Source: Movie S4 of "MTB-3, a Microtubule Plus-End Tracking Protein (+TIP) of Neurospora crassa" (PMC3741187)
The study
The authors tag MTB-3, the Neurospora crassa homologue of the microtubule plus-end protein EB1, with GFP and film it in living cells of this filamentous fungus. They look at it in wild type, after drugs against microtubules or actin, and in mutants of microtubule motor-related proteins. They also study strains lacking mtb-3.

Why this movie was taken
It is part of the motor mutant experiments. The strain lacks kin-1, the gene for conventional kinesin, and expresses MTB-3-GFP (label in frame: Δkin-1/MTB-3-GFP). Green is MTB-3-GFP, the only marker shown. It is a single panel of one living hypha, imaged by laser scanning confocal microscopy with the inverted agar block method. The printed clock runs from 0.0 s to 8.4 s in the usable frames. The file has 22 frames, but only about 7 are distinct. No scale bar is visible in the frames supplied.

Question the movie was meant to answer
In a hypha without conventional kinesin, where is MTB-3-GFP, what size and shape are its signals, and do they move, and if so how?

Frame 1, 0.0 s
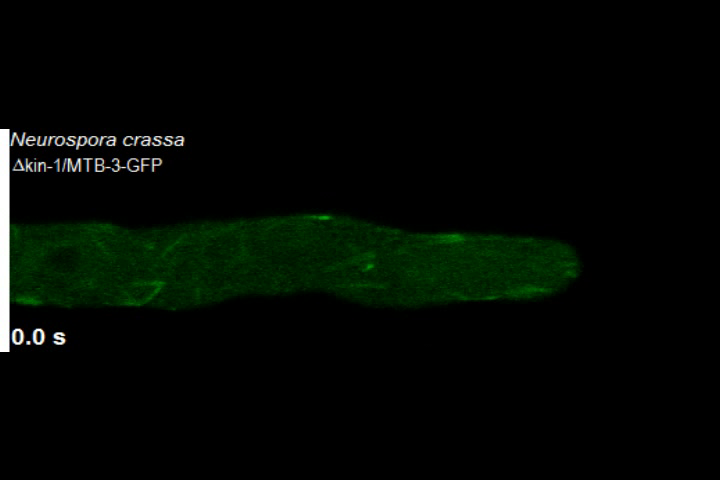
A growing Neurospora hypha extends at its apex, the rounded end here, and its microtubules serve as tracks for nuclei and for cargo moving to and from that tip. MTB-3, like EB1 elsewhere, is expected to bind the freshly assembled tubulin at growing plus ends and fall off as that lattice matures, producing short comets that advance with polymerization. Conventional kinesin normally walks toward plus ends carrying cargo. In filamentous fungi it also helps dynein accumulate there [PMC9802684], and Neurospora's very fast polymerization is reported to depend on motors [PMC5133687]. The movie asks whether MTB-3 still finds and follows plus ends when this motor is missing.

At this moment most of the MTB-3-GFP lies in a diffuse cytoplasmic pool, with a small share concentrated in scattered streaks and patches. Several lie along the cortex, and two short ones point at the pole of the tip dome. Behind them, MTB-3 marks longer oblique lines and an angular, bent structure near the cortex, which suggests label along stretches of microtubule, perhaps bent or crossing, rather than only on compact caps. A round region that largely excludes MTB-3 is probably a nucleus or vacuole. The hypha is uneven in width, but that alone says little about the missing kinesin. One frame cannot show whether any signal moves.

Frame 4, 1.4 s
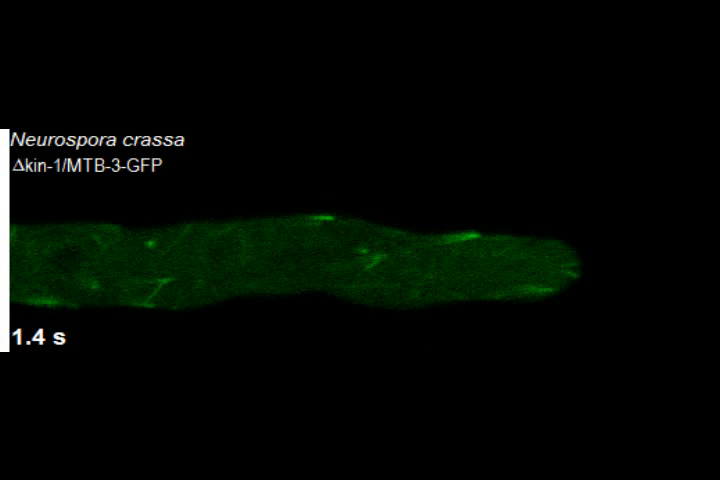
Without conventional kinesin, MTB-3 still appears to follow growing plus ends. A cortical streak behind the apex and another far back, on the opposite flank, both lie about a fifth of a hyphal width closer to the tip, keeping their elongated form. Plus-end polymerization toward the apex would explain this, with MTB-3 binding new tubulin ahead and leaving older lattice behind. The apex has barely advanced, and the round excluding region beside the rear streak is nearly stationary, so bulk flow is a poor explanation. Streaks at the mid-hyphal bulge and beside the apex advance less than a tenth of a width, so rates may differ. One streak at the pole of the tip dome now reaches the apical membrane.

Deeper in, the long arm of the angular structure reaches about a tenth of a hyphal width farther forward while MTB-3 clears from its rear, the pattern expected of brief binding behind a growing end; its oblique arm remains. Compact spots that were faint before now show near there and behind it, perhaps plus ends entering the plane. Matching signals across 1.4 s remains tentative.

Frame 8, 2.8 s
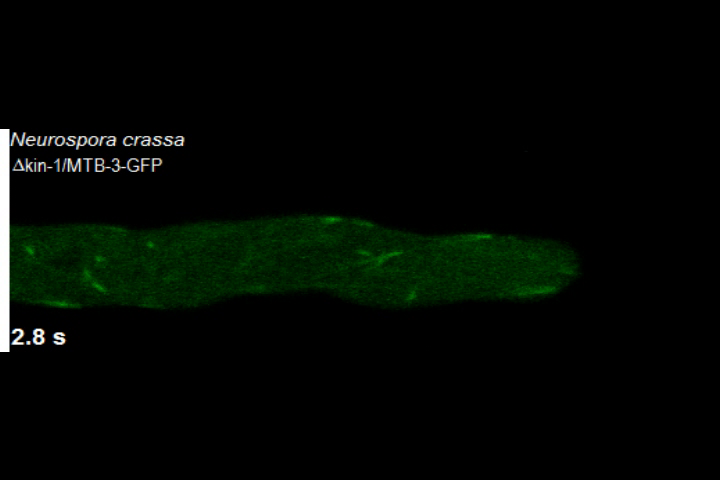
Plus ends probably keep growing toward the apex without conventional kinesin, at unequal rates. The rear cortical MTB-3 streak has advanced again, by about a fifth of a hyphal width, while still hugging the membrane. The streak on the opposite flank behind the apex has moved somewhat less, and the one beside the apex hardly at all. The apex itself is nearly still, so polymerization explains this better than tip growth or flow. At the pole of the dome, the streak that had reached the apical membrane is dimmer, as expected if growth stops there, though it may be leaving focus.

Deeper in, MTB-3 now extends about a fifth of a width forward along one arm of a branched figure, probably a growing end crossing another microtubule. The oblique arm that persisted earlier in the angular structure has lost its label, so MTB-3 probably does not coat that microtubule stably, although loss of focus remains possible. Around the excluding region, new oblique segments and spots suggest microtubules skirting a nucleus or vacuole, but their direction is mostly unresolved. One compact spot, about a hyphal width ahead of that region, has stayed put, so not every MTB-3 signal tracks forward; it may be a paused end or one seen end-on.

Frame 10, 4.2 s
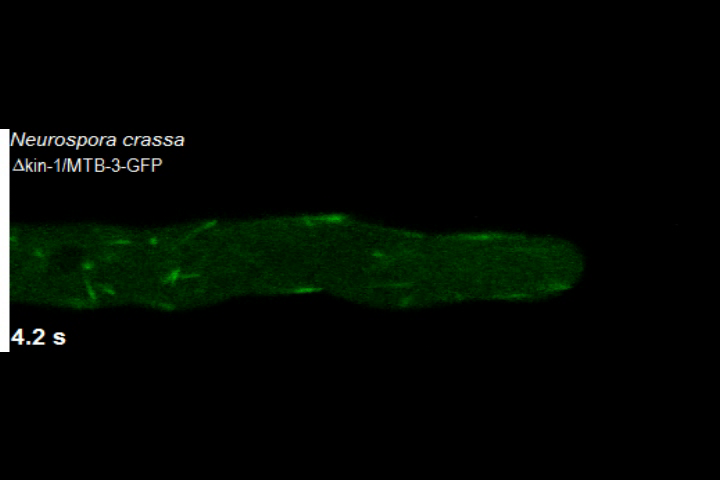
Plus ends still appear to polymerize mainly toward the apex without conventional kinesin, and new ones keep arising or entering the plane. The long MTB-3 streak beside the apex, nearly static before, has resolved into two: one reaches about a sixth of a hyphal width farther forward, into the curve of the tip dome, and one lags behind it. Two overlapping ends would explain this, one of them now growing on. The apex itself has advanced only slightly, and the labels at its pole have gone. The streak on the other flank behind the apex has not advanced.

In mid-hypha, MTB-3 has left the forward arm of the branched figure within 1.4 s, while a compact spot lies about a fifth of a width ahead of the other arm's previous place, probably its growing end. This again suggests transient binding, though loss of focus remains possible. A bright streak on the concave flank and a forked figure have appeared farther back. An oblique line now meets the opposite cortex along the path of a fainter line last seen at 1.4 s and reaches about 0.3 widths farther, so a microtubule probably grew outward there. The compact spot a hyphal width ahead of the excluding region still holds its place; another has appeared against the region's front border.

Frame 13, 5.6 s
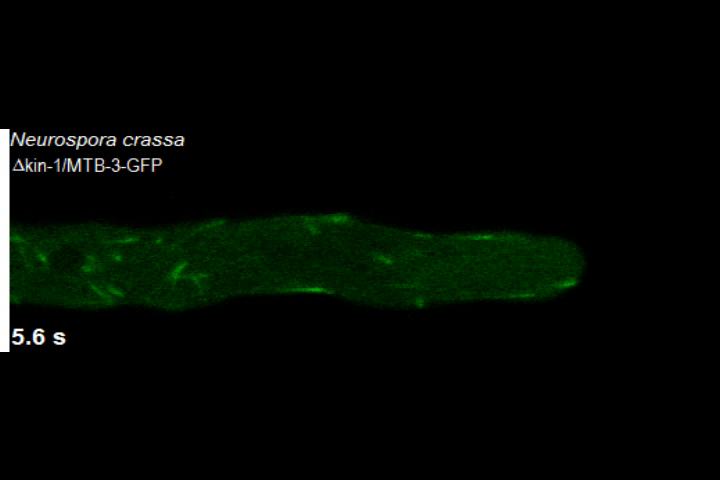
Plus ends continue to assemble toward the apex without conventional kinesin, both along the cortex and deeper inside. The oblique line that met the membrane in the rear half has advanced by about a tenth of a hyphal width and now lies flatter against the cortex. This supports microtubules growing outward, then being deflected along the membrane. A streak behind it and both streaks beside the tip dome make similar advances, and the one on the concave flank a slightly larger one, while the apex barely moves.

Rates remain uneven: the fronts of the bright bulge streak and the brightest part of the long streak on the same flank behind the apex hardly advance, so those ends may be paused. From the rear of the bulge streak, a short MTB-3 segment now runs inward, so one microtubule may be growing away from the membrane.

Behind the excluding region, one MTB-3 spot has elongated toward it, while the spot at its front border stays put but dims. The spot farther forward, immobile until now, has crept slightly ahead and dimmed, and a new compact spot has appeared between them. Nearby, one oblique segment has extended forward and another lies at a shallower angle, perhaps through microtubule bending or replacement by another filament. Some identities remain uncertain at this sampling.

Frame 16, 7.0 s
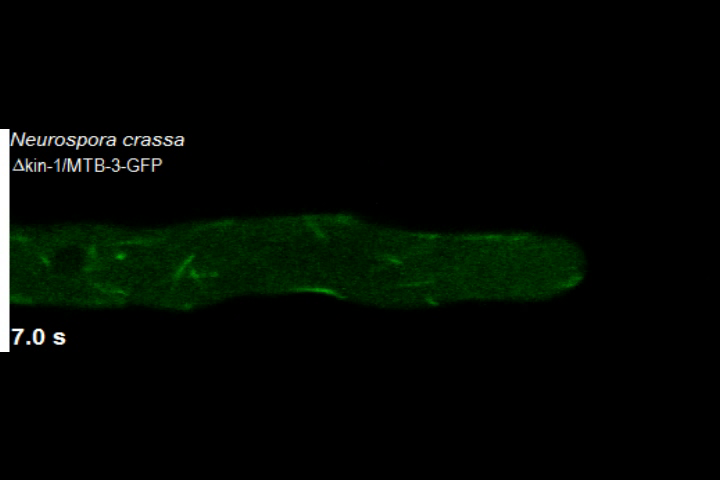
Plus ends keep polymerizing toward the apex without conventional kinesin, and the cortex appears to steer some of them. The MTB-3 streak on the concave mid-hyphal flank has advanced by about a sixth of a hyphal width and now bends around the contour where the hypha widens, as expected if a growing microtubule is deflected along the membrane. On the opposite flank behind the apex, the long streak has dimmed and moved little, while a separate peak now stands out about a third of a width ahead of it, more likely a second end than one resumed run. The dome streak follows the curved membrane but dims, and the streak trailing it has gone.

Deeper in, several short segments move forward while the apex stays nearly still. The oblique arm of the forked figure has extended forward and outward, and MTB-3 has largely left its former rear junction, consistent with brief binding. At the bulge, the cortical streak has lost over half its label above the cytoplasmic pool while the inward segment has lengthened, so one end may be stalling as another grows inward. The compact spot that appeared at 5.6 s ahead of the excluding region brightens and barely moves; the one at the region's front border keeps fading, and the earlier immobile one farther forward is no longer distinct.

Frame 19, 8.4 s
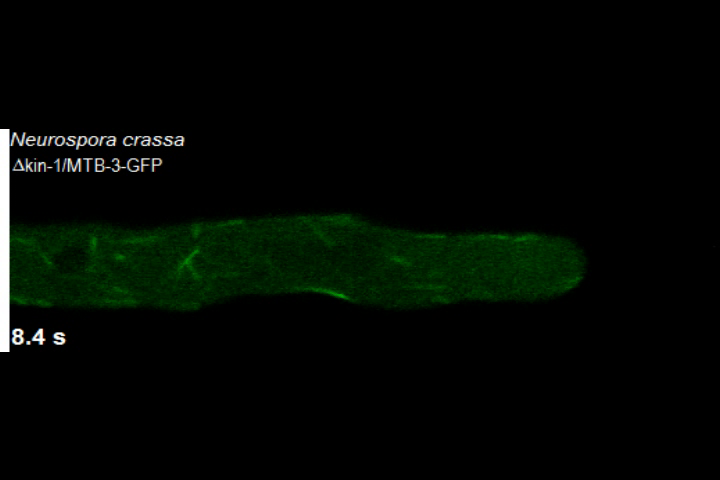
Plus ends keep assembling toward the apex without conventional kinesin, but not all grow outward. The oblique MTB-3 line running inward from the bulge has extended again, forward and deeper, so its microtubule probably leaves the membrane. Near the opposite flank, a compact signal has moved forward and flattened along the cortex, as expected for a deflected end. On the concave flank, the MTB-3 front advances slightly while label clears from its rear, consistent with new binding ahead and release from aging lattice. On the flank behind the apex, two separate streak fronts both advance by about a tenth of a hyphal width, which supports two growing ends there.

The forked figure now forms a cross: one arm has extended outward while the side branch has lost its label, probably leaving two overlapping microtubules. MTB-3 fades further in the tip dome without advancing; growth may have stopped at the membrane, or the end may have left focus. Ahead of the excluding region, a transverse segment sharpens and shifts outward, and the compact spot dims in place. Across 8.4 s, forward-moving elongated signals therefore coexist with a few compact ones that stay nearly still for about 3 to 4 s each.

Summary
Microtubules extend through the hypha by adding tubulin at their plus ends. MTB-3, like EB1 elsewhere, probably binds this new lattice and leaves as it ages, so its streaks advance without the whole filament moving. From 0.0 to 2.8 s, cortical streaks in the rear and behind the apex moved forward at unequal rates, while the excluding region, probably a nucleus or vacuole, stayed nearly still. Label at the pole of the dome reached the apical membrane by 1.4 s and had gone by 4.2 s. By then another streak had grown into the dome, and an oblique line had met the cortex in the rear half. That line's front slid about a third of a hyphal width forward by 8.4 s, flattening against the membrane, as expected if growth is deflected. From 4.2 to 8.4 s, another streak grew around the concave flank and its rear cleared, while a segment at the opposite bulge grew inward. The dome streak faded from 5.6 to 8.4 s. The faster fronts moved about 0.08 to 0.16 hyphal widths per second, the apex about 0.01, so polymerization explains their motion better than bulk flow or tip growth.

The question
The movie answers much of it. Without conventional kinesin, MTB-3-GFP occupies the cytoplasm, cortical streaks, oblique internal segments and compact spots (all frames). Spots span roughly a tenth of a hyphal width; bright streaks reach about 0.7 (7.0 s). Many elongated signals move toward the apex, clearest for the rear streak (0.0–2.8 s), the oblique line and the concave-flank streak (4.2–8.4 s). Some barely move: one compact spot holds its place from 0.0 to 4.2 s and a different one from 5.6 to 8.4 s. One compact signal may shift rearward by 0.14 widths while nearing the cortex (1.4–4.2 s), but its identity is uncertain, so retrograde growth is unproven. The paper's wild-type movie (S1), captioned as showing comets moving both ways, has a similar density of MTB-3 signals and a similar median length relative to hyphal width. Conventional kinesin is therefore not needed for MTB-3 to form and carry these signals. Different optics, single hyphae, sparse sampling and no scale prevent comparing speeds.

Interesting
1. One MTB-3 streak follows the concave flank (4.2–8.4 s), so the cell wall's shape may guide microtubules through simple bending or cortical attachment. The bend is clear; its cause is not. Tubulin imaging in shaped microchannels, with and without actin drugs, could separate these.

2. Segments and spots gather beside the excluding region, and one behind it advances and lengthens up to its border (2.8–8.4 s). Microtubules may skirt or contact a nucleus, or start there. Wild-type hyphae show several similar round regions, but the identity is unproven and confidence is low. A nuclear marker, a spindle-pole-body marker and faster volumetric imaging would test it.

3. The streak at the mid-hyphal bulge creeps forward by only a quarter of a width in 8.4 s and loses most of its label after 4.2 s, while an inward segment lengthens from its rear by over a third of a width. The bulge may stall plus ends or redirect some inward, or bundled microtubules may overlap there. Confidence is low to moderate; dual tubulin and MTB-3 imaging, with kymographs in wild type and mutant, could decide.

